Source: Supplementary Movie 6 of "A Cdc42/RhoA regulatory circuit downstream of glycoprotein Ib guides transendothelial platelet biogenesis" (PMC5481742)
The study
Platelets come from megakaryocytes, large bone marrow cells that extend long protrusions (proplatelets) into marrow blood vessels called sinusoids. The authors use mice lacking particular proteins in megakaryocytes and platelets to ask how the small GTPases RhoA and Cdc42 and the receptor GPIb affect where these cells sit and how they make proplatelets.

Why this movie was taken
It films the double mutant, lacking both RhoA and Cdc42 in megakaryocytes and platelets, to compare with wild type and RhoA single mutants. Intravital two-photon microscopy of skull bone marrow in a living, anaesthetised mouse. Green: injected anti-GPIX antibody (Alexa Fluor 488), labelling megakaryocytes and platelets. Red: injected tetramethylrhodamine dextran (2 MDa), showing the marrow vasculature. Single panel; printed clock (min:s) runs from 00:00 to 17:50, about 5 s per frame. The scale bar has no printed length; the related figure panel uses 50 µm.

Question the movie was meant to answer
Where are megakaryocytes lacking both RhoA and Cdc42 relative to the vessels, and what do they do over time?

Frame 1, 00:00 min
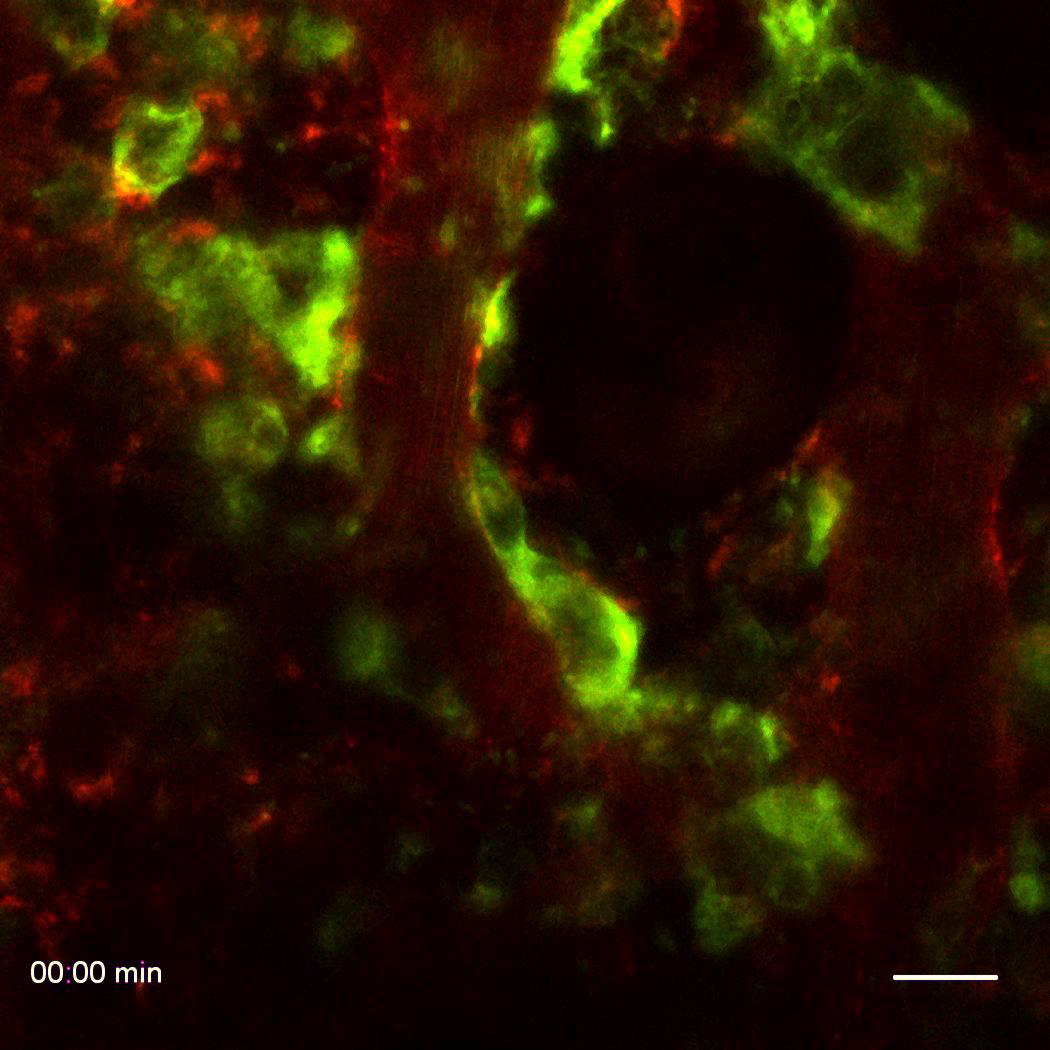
Megakaryocytes mature in the bone marrow beside sinusoids, blood vessels with a thin endothelial wall. They normally push proplatelets through this wall, and flowing blood helps release platelets from them. RhoA drives actomyosin contractility and Cdc42 controls actin polarity and protrusion, so the two GTPases should help decide whether a cell stays outside, sends in only a protrusion or crosses whole. Loss of RhoA alone has been reported to let whole megakaryocytes enter sinusoids; this movie asks what happens when Cdc42 is missing too.

At the start, many double-mutant megakaryocytes lie against the vessels, apparently on the marrow side. One elongated cell, or perhaps two in contact, follows the curved sinusoid wall, and a large cluster borders the opposite side; other cells sit farther away. Anti-GPIX outlines their surfaces and probably some internal membrane, while the unlabelled interiors are probably nuclei. Dextran fills the lumens, where faint streaks suggest blood cells moving during the scan; its brighter patches at the wall and in the marrow are probably endothelial or phagocyte uptake. The central sinusoid holds no obvious whole megakaryocyte or long proplatelet. One optical plane cannot exclude contacts above or below, and only time will show whether these cells are stationary.

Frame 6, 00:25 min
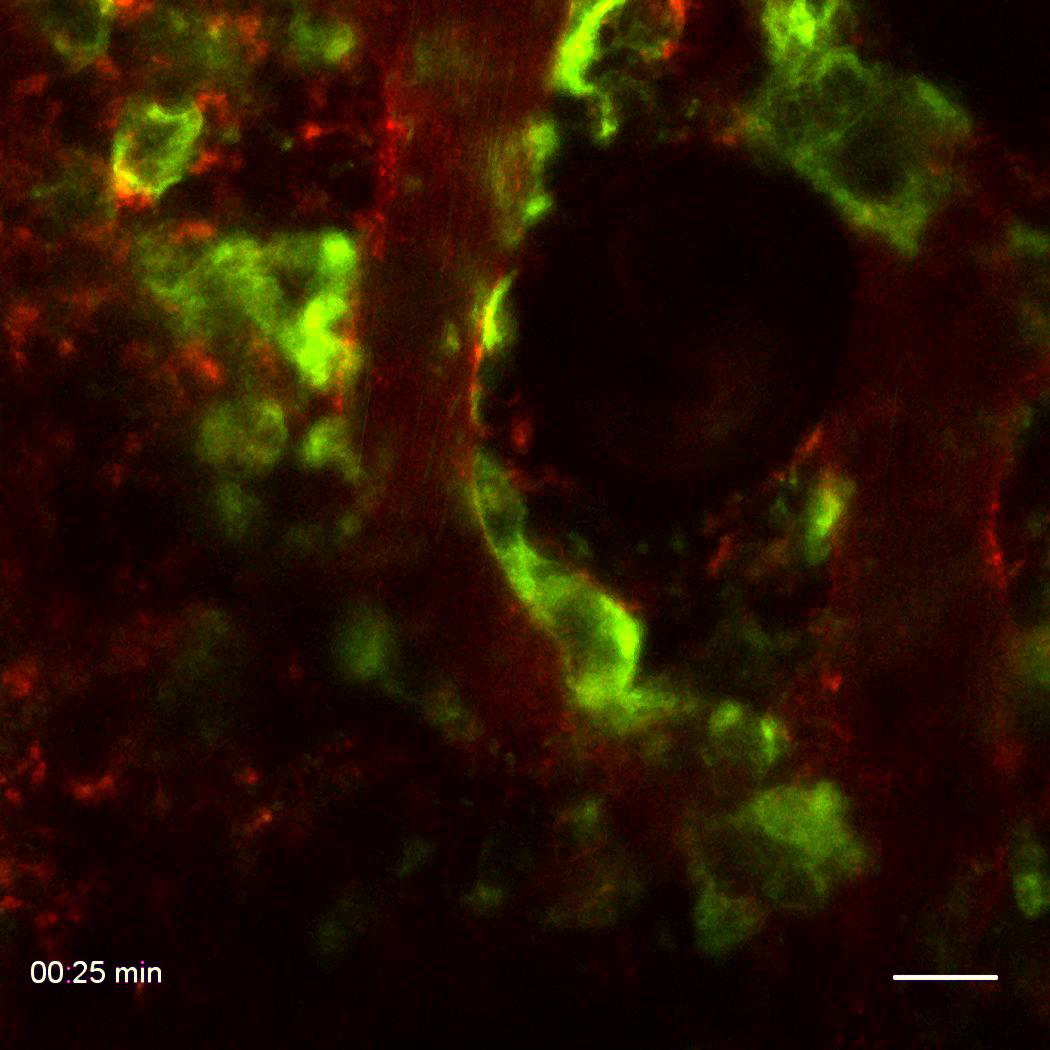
The double-mutant megakaryocytes hold their places over these 25 seconds. The elongated cell on the sinusoid wall and the cluster opposite keep their outlines and contacts, and neither sends a clear protrusion into the lumen. This is too short to call them arrested, because proplatelets in wild-type marrow usually lengthen over minutes.

The blood, by contrast, keeps moving. Fine streaks along the vessel axis change from frame to frame, as expected if platelets and other cells cross the scan quickly, so the neighbouring megakaryocytes remain exposed to flow-generated shear.

A small GPIX-positive body stands out near the wall by 00:20 and is still close by at 00:25. Fainter bodies seen upstream earlier may be the same object drifting slowly, but its identity cannot be followed securely. It could be a platelet clump, a shed megakaryocyte fragment, or a leukocyte carrying platelets and rolling along the endothelium. No megakaryocyte is seen releasing it.

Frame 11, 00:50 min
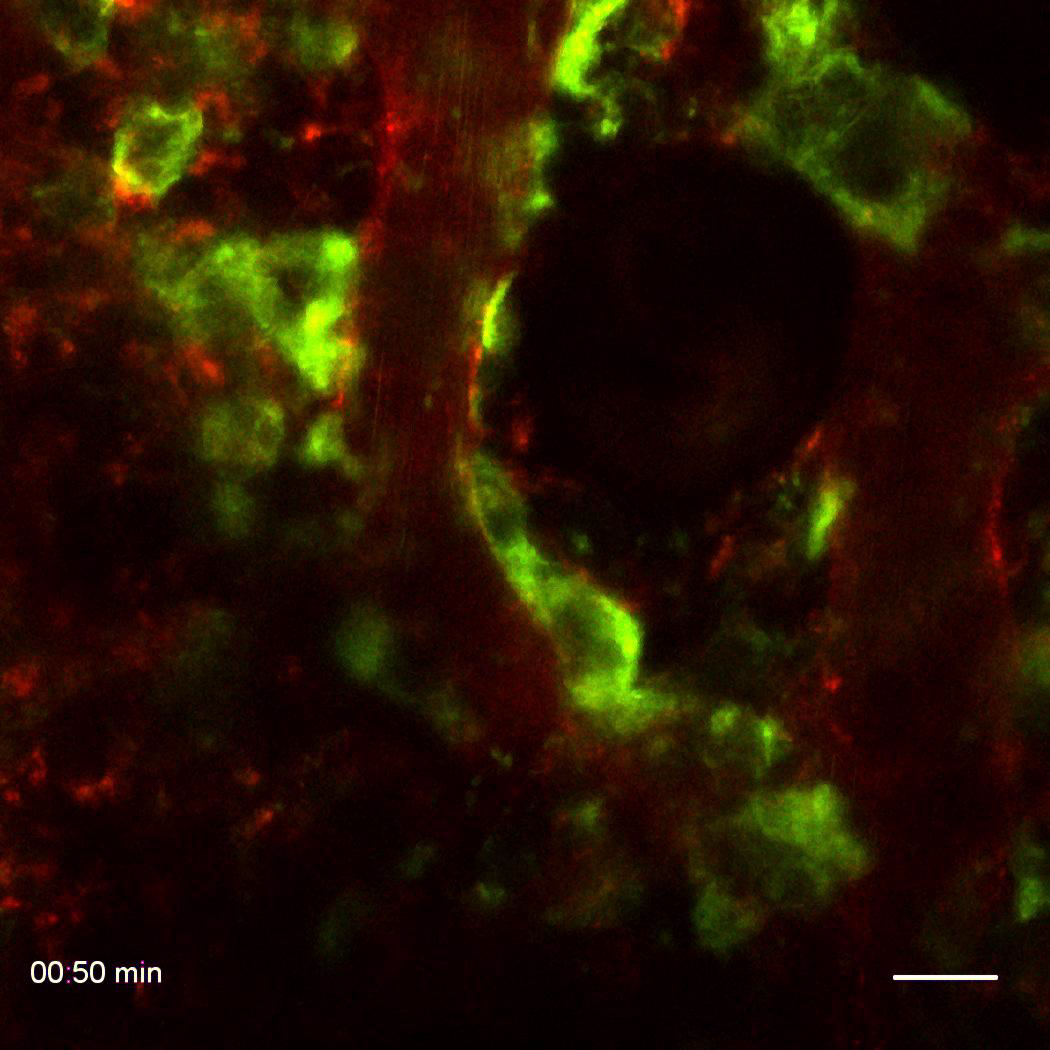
The small GPIX-positive body is travelling along the sinusoid wall, toward the elongated megakaryocyte. It advances between 00:25, 00:35 and 00:40, which supports the earlier suggestion of slow drift. If the scale bar is 50 µm, it covers roughly 2 to 3 µm per second, far slower than the blood cells that blur into streaks beside it. Such slow travel suggests repeated brief adhesion to the endothelium, so a rolling leukocyte carrying platelets is plausible, though a platelet clump or megakaryocyte fragment in slow near-wall flow remains possible. By 00:50 it can no longer be identified securely.

Farther upstream, a faint GPIX-positive spindle about 20 µm long lies in the lumen beside a bright GPIX-positive cell at the wall. It keeps its place at 00:40 and 00:50 while streaks pass, so it is probably held there. It could be the end of a thin proplatelet, but its base is not resolved.

The main megakaryocytes keep their shapes and wall contacts, and no whole cell enters. The GPIX signal is missing at 00:30 and 00:45 through channel dropout, not cell loss.

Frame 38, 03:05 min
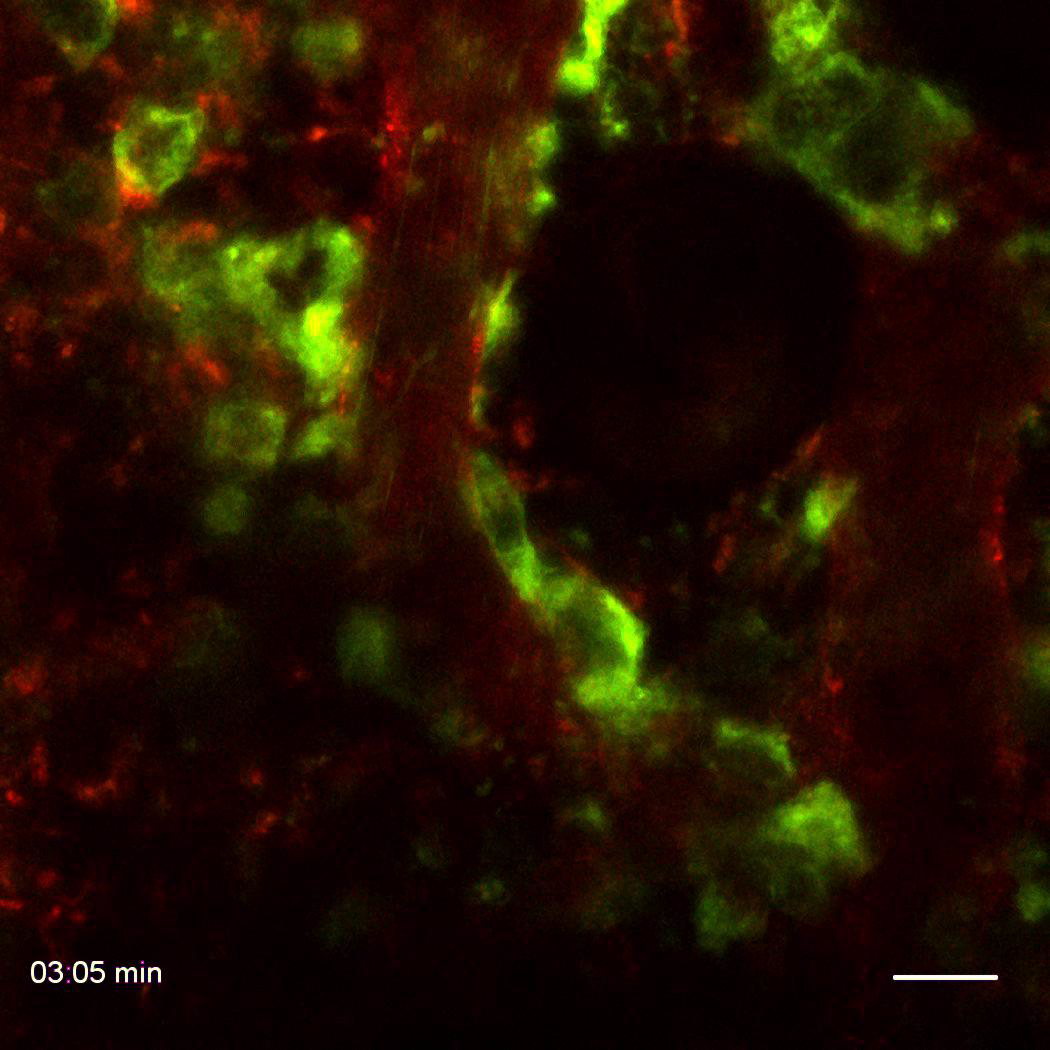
A thin GPIX-positive strand now trails in the central sinusoid of the double mutant. Near the bright wall cell upstream, fine filaments touch or nearly touch that cell at 01:00 to 01:05. From about 01:15 to 02:00 a curved strand at least 50 µm long (if the bar is 50 µm) lies along the wall downstream of it, then becomes indistinct. It keeps roughly the same course for many frames while streaks of passing blood change, so it is probably a slender proplatelet held at one end and swayed by flow; a platelet string is an alternative, and its origin is not resolved.

Beside the large cell near the other vessel, a ring-like GPIX-positive body comes into view by about 01:35. It brightens and slides some 10 µm along the cell's flank toward the tip by 03:05, with a narrow dark gap in several frames. It therefore looks more like a separate small cell or platelet-coated leukocyte than a knob of the megakaryocyte, although a bud joined in another plane is possible.

The elongated cell and the cluster keep their vessel contacts. Changes in the cluster's interior may reflect a small focus shift, and no whole cell enters the lumen.

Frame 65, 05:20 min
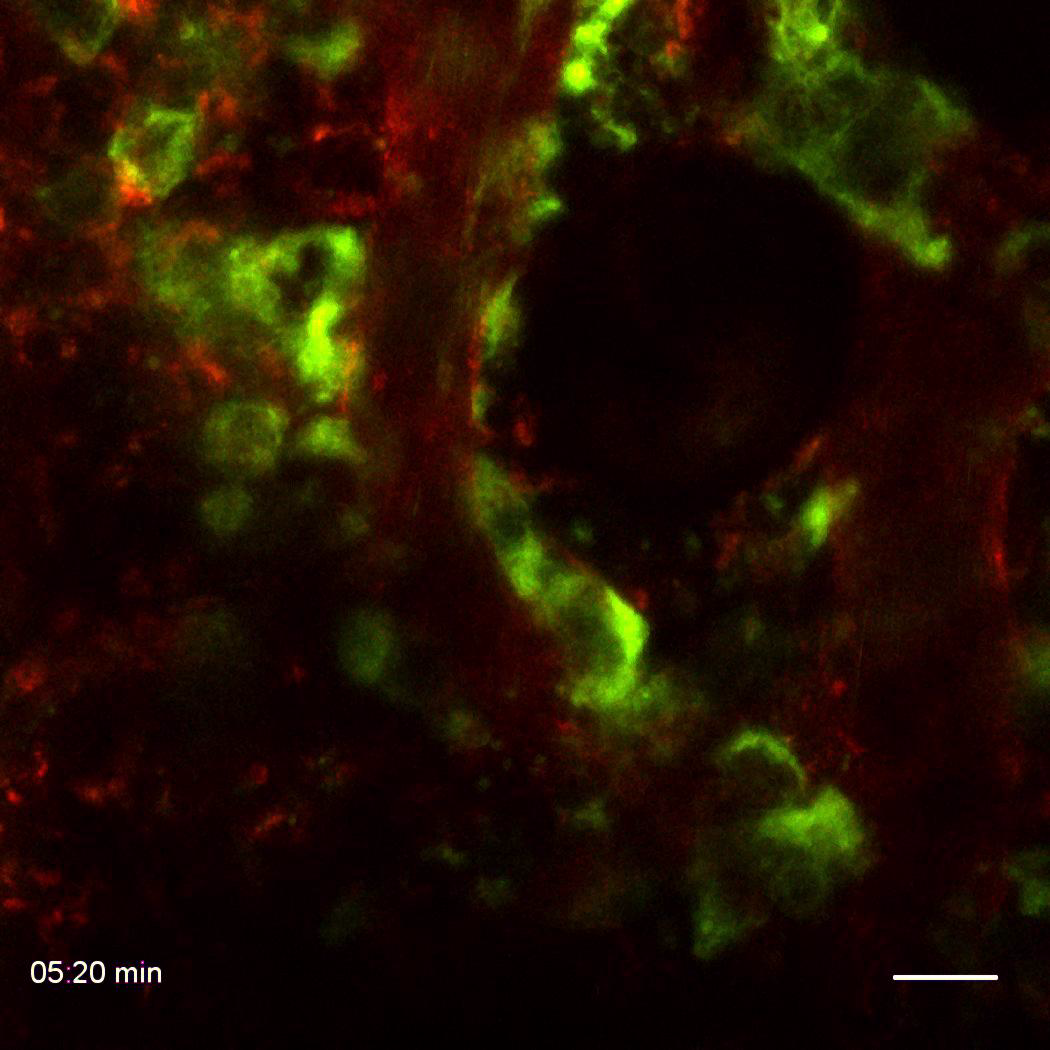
The small GPIX-positive body beside the large double-mutant megakaryocyte moves around onto the cell's tip. It stays rounded, creeping about 15 µm along the flank between 03:05 and 05:20 (if the bar is 50 µm), at first with a narrow dark gap and from about 04:00 in close contact, so that by 05:20 tip and body look like one smooth taper. The gradual travel of a compact body fits a separate adherent cell or clump better than membrane remodelling by the megakaryocyte, though fusion or a hidden connection cannot be excluded. The megakaryocyte's own margin shifts little.

In the central sinusoid, a thicker GPIX-positive body with a thin tail enters the field from upstream at about 05:15 and lies in the lumen next to the bright wall cell. It could be the head of a proplatelet; its parent lies out of view.

The small profile below the cluster broadens, and the cell beyond the elongated one shows a thinner rim. The elongated cell's GPIX-poor interior also becomes less distinct, so a small focus shift probably contributes. Changing streaks show that blood still flows past, and no whole megakaryocyte enters a vessel.

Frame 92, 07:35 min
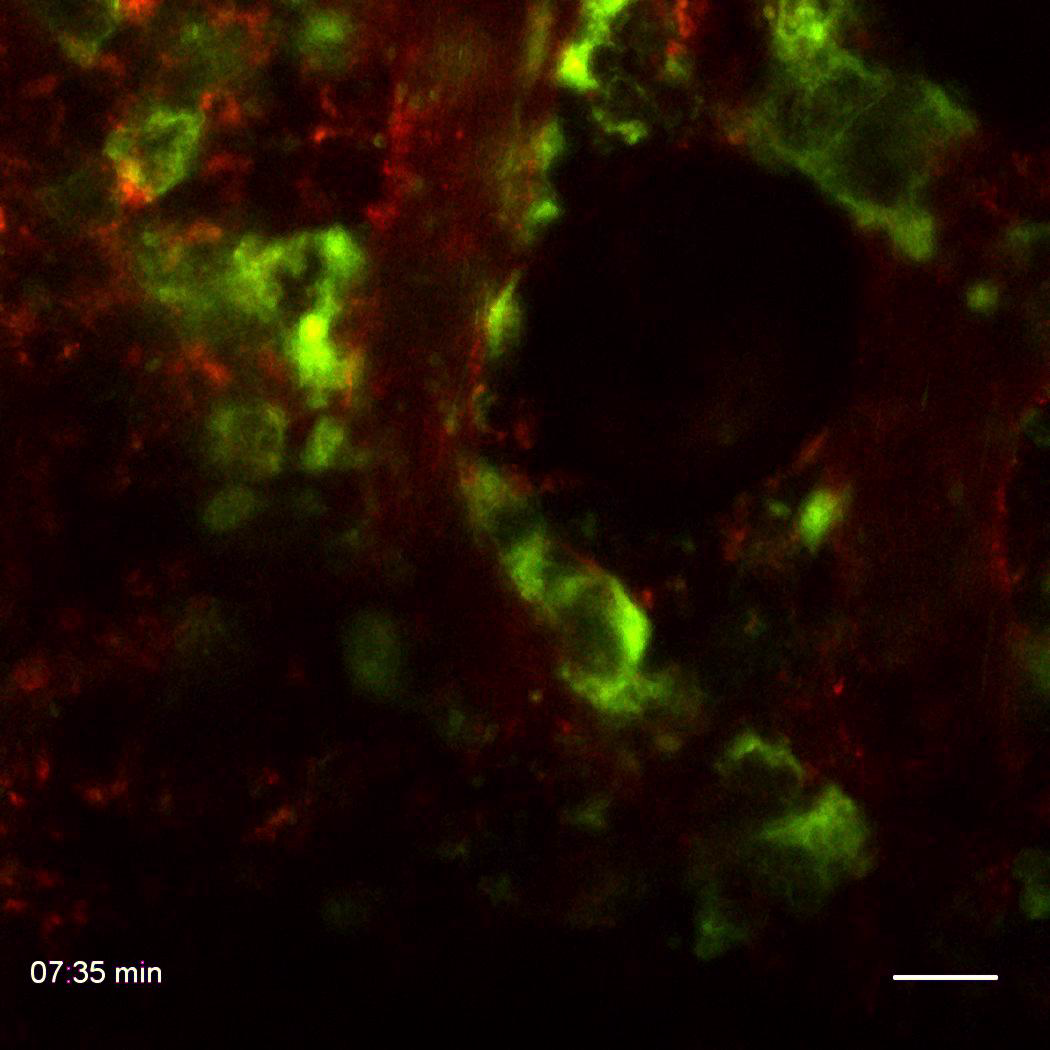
The small GPIX-positive body leaves the tip of the large double-mutant megakaryocyte. It is still attached by a narrow bridge, or touching, at 05:45 and is clearly separate at 05:50, after which it moves roughly 15 µm within half a minute and then creeps on. It is about 12 µm across (if the bar is 50 µm), far larger than a platelet. Separation alone could suggest a shed proplatelet fragment, but the same body had slid along the cell's flank for minutes before reaching the tip. A migrating small GPIX-positive cell or a leukocyte carrying platelets is therefore at least as likely, and the shorter, blunter tip is largely the body's departure. A second, much smaller and fainter body appears below the tip at 05:50 and creeps about 20 µm along the vessel before it is lost near 06:55; it could be a true small fragment or an adherent platelet.

In the central sinusoid, the luminal body beside the bright wall cell stays and thickens, with a fine tail extending downstream. Its persistence over two minutes while streaks change shows that it is held against the flow, as expected for an anchored proplatelet.

The other megakaryocytes stay beside the sinusoids, with none crossing whole.

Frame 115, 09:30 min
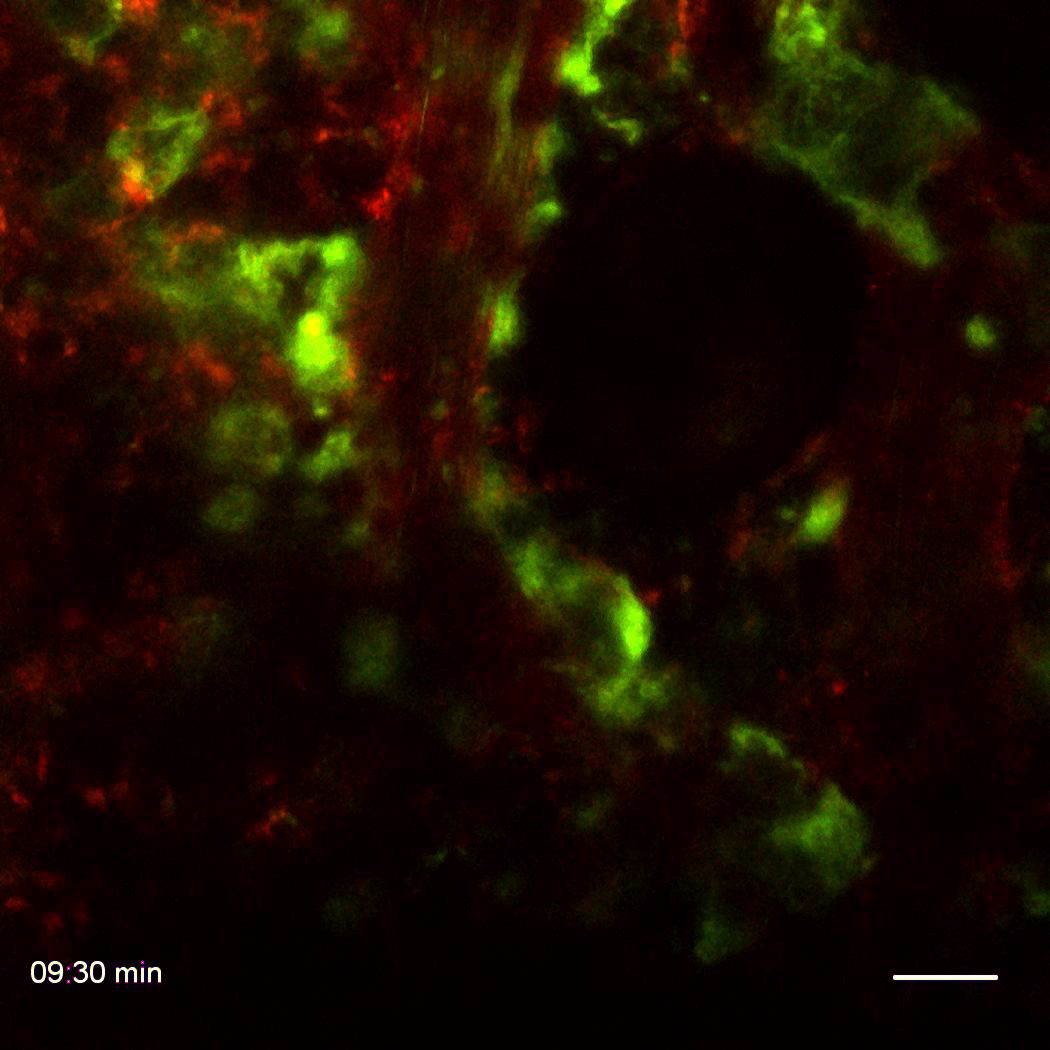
A proplatelet-like strand is advancing along the central sinusoid of the double mutant. The thick GPIX-positive head that had stayed beside the bright wall cell for minutes moves roughly 20 to 25 µm downstream between 08:30 and 09:30 (if the bar is 50 µm), with a thin tail reaching ahead of it along the wall. Its slow advance, well under 1 µm per second, while passing cells blur into streaks, means that something upstream still holds it. Flow drag on an anchored proplatelet would do this, perhaps with microtubule sliding; its parent cell lies out of view or unresolved.

The small body that left the large cell's tip stays rounded and creeps another 20 µm or so along the neighbouring vessel. It is too slow to be free in the bloodstream, so adhesion is likely. The megakaryocyte's end narrows and extends by a few micrometres, but forms no long shaft.

The cluster and the elongated cell keep their places, and no whole megakaryocyte enters a vessel. The elongated cell's fading rim again suggests focus drift.

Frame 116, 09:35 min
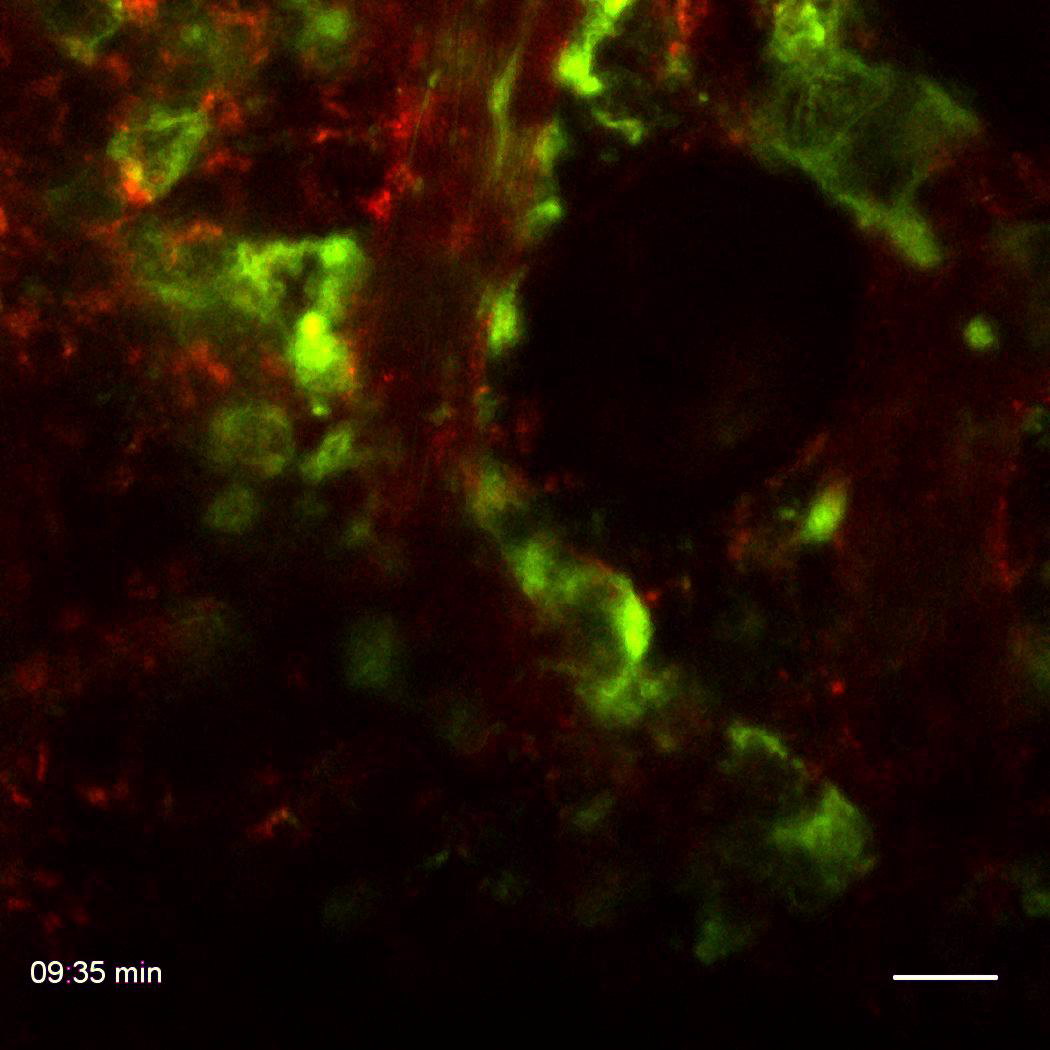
The double-mutant megakaryocytes do not visibly move over these five seconds. The cluster, the elongated wall cell and the tapered tip of the large cell all keep their outlines, as expected if any remodelling here takes minutes.

The short interval does help with the GPIX-positive strand in the central sinusoid. It is still beside the wall in nearly the same place, while the fine streaks of passing blood around it differ. Free platelets would have been swept away in that time, which supports a proplatelet held at one end and aligned by flow, although a platelet string stuck to the endothelium would look similar, and its parent cell remains untraced. Its head looks brighter and more compact, but the whole field brightens by about a tenth in both markers at the same moment, so a change of focus explains at least part of that.

The small body by the neighbouring vessel has not measurably moved, which fits slow, adhesive creeping rather than free transport in blood.

